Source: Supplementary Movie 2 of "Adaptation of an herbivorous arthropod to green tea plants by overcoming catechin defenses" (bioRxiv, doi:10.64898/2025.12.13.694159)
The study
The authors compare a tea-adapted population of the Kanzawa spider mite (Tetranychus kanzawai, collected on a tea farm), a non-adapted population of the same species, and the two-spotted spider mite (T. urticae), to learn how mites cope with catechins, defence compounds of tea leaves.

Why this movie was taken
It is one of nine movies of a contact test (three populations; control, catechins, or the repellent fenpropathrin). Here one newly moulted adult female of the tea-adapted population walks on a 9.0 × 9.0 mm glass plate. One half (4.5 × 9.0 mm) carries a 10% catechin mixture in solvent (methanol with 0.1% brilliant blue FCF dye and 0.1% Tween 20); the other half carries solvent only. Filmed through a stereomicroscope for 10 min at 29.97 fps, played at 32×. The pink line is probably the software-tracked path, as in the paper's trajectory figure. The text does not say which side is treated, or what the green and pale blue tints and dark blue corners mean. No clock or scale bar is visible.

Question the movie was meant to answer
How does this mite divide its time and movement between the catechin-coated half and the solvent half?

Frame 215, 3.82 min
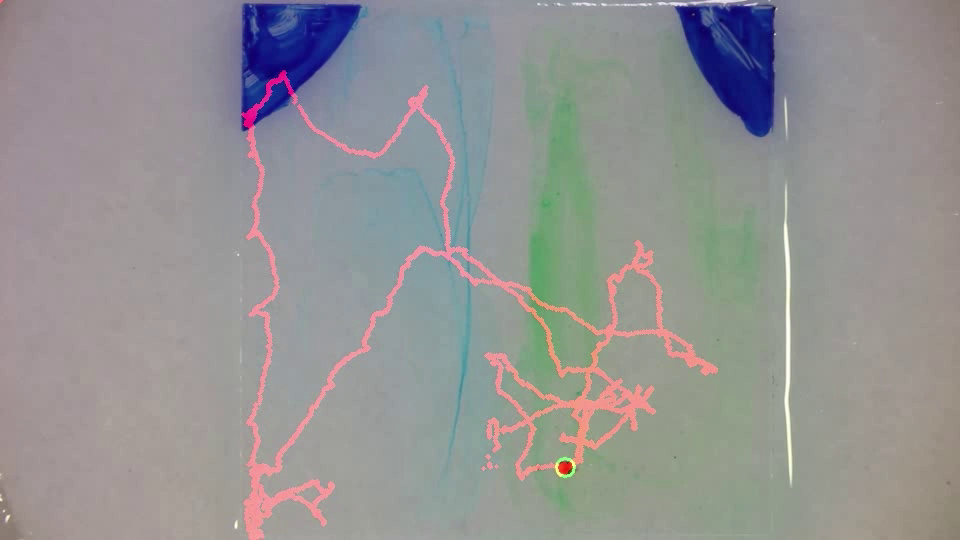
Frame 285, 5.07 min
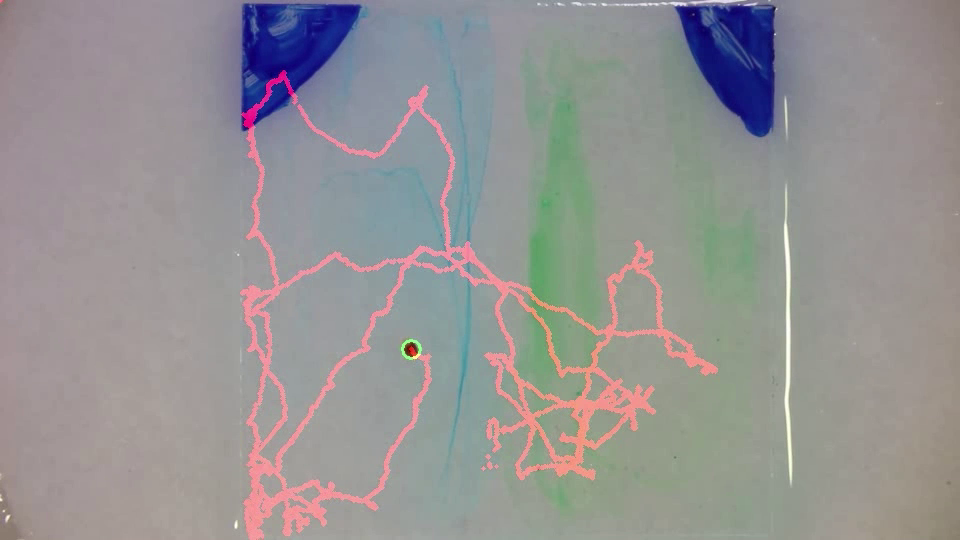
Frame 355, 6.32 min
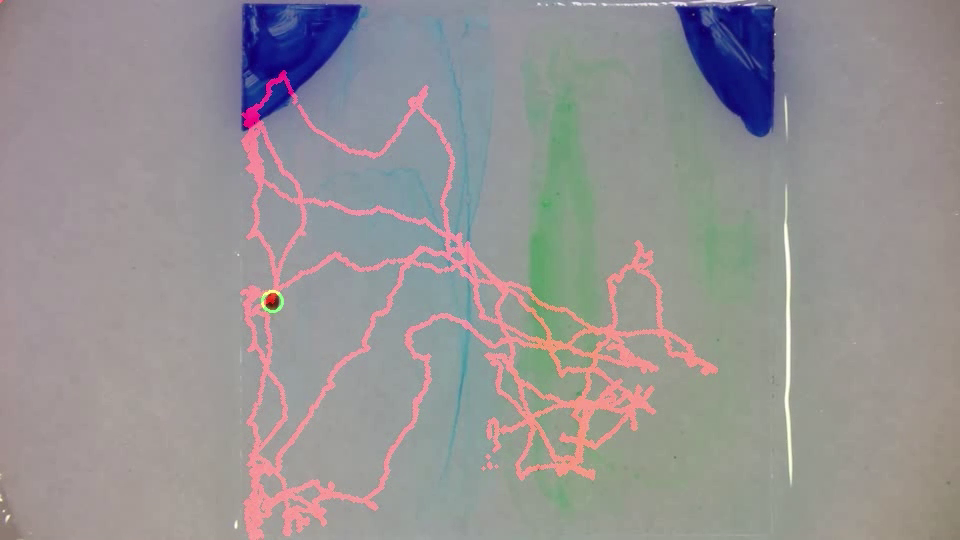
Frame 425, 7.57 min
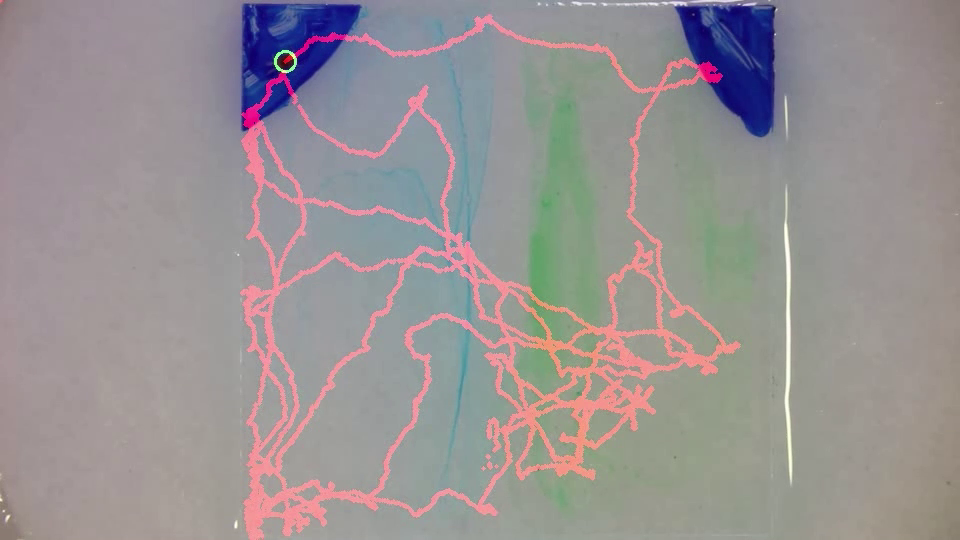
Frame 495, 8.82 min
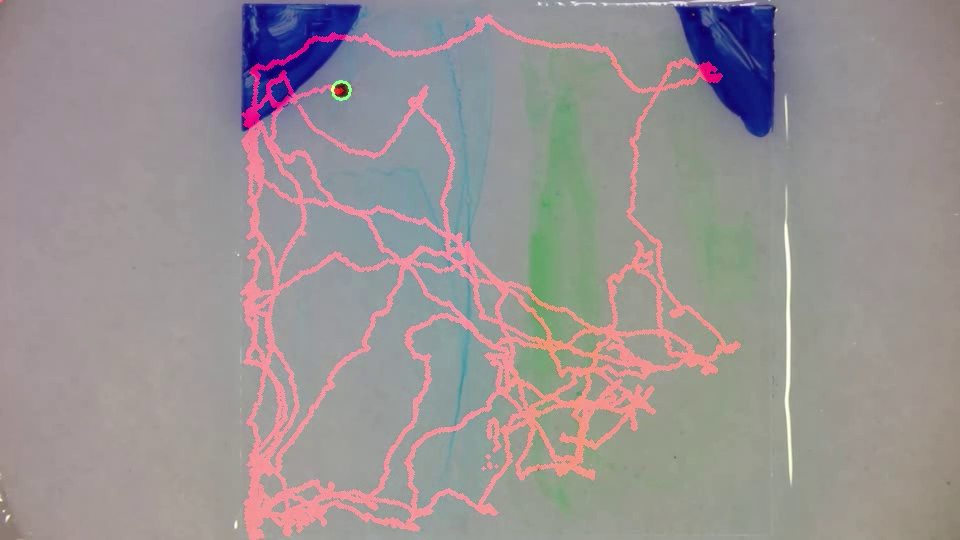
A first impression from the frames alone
Rim-following toward the streaked half stops at or before the coating border, although she crosses the border freely in the open. Seen in frames: she heads along the base toward the streaked half three times and leaves the rim each time, roughly 2 mm short of the midline before 5.07 min, at about the midline around 6.7 min, and roughly 1.5-2 mm short after 8.29 min. Around 8.9-9.0 min she follows the top edge toward the streaked half, turns about at the midline, then heads down into the open. No run continues along a streaked-half rim, yet she enters that half five times. Inference: contact with the coating at the edge may break the touch-guided rim response, so an effect of catechins could appear as loss of edge-following rather than refusal to enter. Two of the base departures occur too far away for contact sensing, so chance, silk or rim shape could also explain the pattern.

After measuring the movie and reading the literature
Tea-adapted mite shuns catechin-coated plate edges
In one film, a tea-adapted spider mite that hugs the plate edge on the clean half walked onto the catechin-coated half six times but came back each time (0 of 6) without reaching that half's outer edge; why is untested.

Untested first: this is one mite, with no swapped-side plate, clean-margin plate or replicate track, so the cause is inferred.

Spider mites on a small plate tend to walk along its edges. In the solvent movie of the same tea-adapted population, 87% of left-half and 78% of right-half frames lie within 0.6 mm of a rim. Does a catechin coating change this in a mite that still walks onto it?

The reader's events are real. She goes along the base toward the green half three times and leaves at x = 2.26, 4.17 and 3.08 mm (midline 4.5 mm), and along the top to 4.42 mm before turning into the open (seen). Thirteen of 14 midline crossings are in the open. Green is the catechin side: taking it as treated gives PI -0.34, against -0.36 printed.

The stronger fact lies inside the coated half. None of her six visits reached an outer rim, against five of five on her clean half and nine of nine open visits to the right half of solvent plates. Beyond x = 5 mm, 0 of 161 frames lie within 0.6 mm of a rim, against 40-83% on solvent plates. This survives dropping her first visit (0 of 96) or the corners (0 of 155). She did not slow and crossed the densest streak.

Some measurements weaken it. With an 0.8 mm criterion two of six approaches succeed; three visits are no longer than ordinary solvent walks to a rim; turning hardly rises; and one solvent mite uses edges little.

The reader's mechanism fits poorly. Two base departures occur well before the catechin half. Rim runs also stop short in 7 of 19 solvent passes and 5 of 6 on the fenpropathrin plate, whose mite still reached the treated rim. The mite here hardly meets a treated rim, so whether its touch still guides her is unknown. Turning back early, as mild contact irritancy, is simpler; chance or a physical coating difference remain possible.

The authors plot the path in Figure 1g, score only time per half, and state that tea-adapted mites did not avoid catechins. Their boxplot shows all tea-adapted catechin values at or below about zero, not significantly different from solvent. Irritancy on half-treated discs, reduced in resistant strains, is known in T. urticae; what is left as new is entry without edge use, in one animal. The deciding test is rim occupancy per half in the authors' 10-11 tracks per group, then plates with sides swapped and margins uncoated.

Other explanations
1. Chance in one animal (about 22%). For: movie 4 shows 40% edge use on the right and only 2/4 left-to-right rim passes crossing; 2 of 19 solvent visits also miss the rim. Against: 0/6 beside 5/5 on her own clean half.
2. Physical difference: sticky or uneven dried coating, or a different right-hand rim (about 18%). For: streaked dye, weaker tint near top and base margins. Against: right rims are reached in movies 1, 3, 4 and 7; she crosses the densest streak, and tint under her path (median 17.8) matches the area (18.0). Tint is only a proxy for catechin; the test (coat-thickness control, sides swapped) cannot be run here.
3. Rim response lost on contact, the reader's reading (about 5%). Fits the top turnabout (frames 502-508) and second base run, not the two distant departures; needs rim contacts that hardly occur.
4. Silk or earlier trail guiding repeated central crossings: silk is not visible; not testable.
5. Tracking or framing artefact: rejected. Track overlays the drawn path; the right rim lies 42 px beyond her furthest position.

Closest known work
Nearest opened: PMC6917710, contact irritancy of acaricides to T. urticae on half-treated leaf discs, reduced in resistant strains. Same: half-treated arena, contact irritancy, weaker in adapted mites. Differs: scores side after 4 h, no paths or edges. Left as new: in one mite, entry without use of the treated outer edge.
PMC9666306 (opened): T. kanzawai and T. urticae avoid ant traces on leaves, stems and paper paths; same species, choice outcomes only.
PMC10791520 (opened in part): flour beetles' preference for corners over walls; no repellent.
PMC3468593 (not opened; abstract opening): Drosophila boundary preference modelled; no chemical.
Ten searches found no report of edge-following lost on a deterrent coating in mites; Penman et al. 1986 (fenpropathrin), cited by the source, was not read.

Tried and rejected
First ring detector (absolute colour) was weak in 53 frames, replaced by change from frame 1; movie 3 has 26 gaps, movie 5 64 and movie 7 55, interpolated. Slowing on the coating: rejected, 0.34 vs 0.29 mm/s. Sharper turning: 28 vs 23 degrees, too small. Avoidance of the densest tint: rejected. Rim runs stopping at the border as a catechin signature: rejected; left-to-right rim passes reaching within 2 mm of the midline cross in 0/2 (main), 1/6 (movie 3) and 0/3 (movie 5), against 12/19 on solvent; the pooled 1/11 (p = 0.007) comes mostly from the other treated movies, and 7/19 solvent passes also stop short. Movie 3's 72% treated-rim use is inflated by sitting in a corner: 49% in its first visit, 54% without corners.

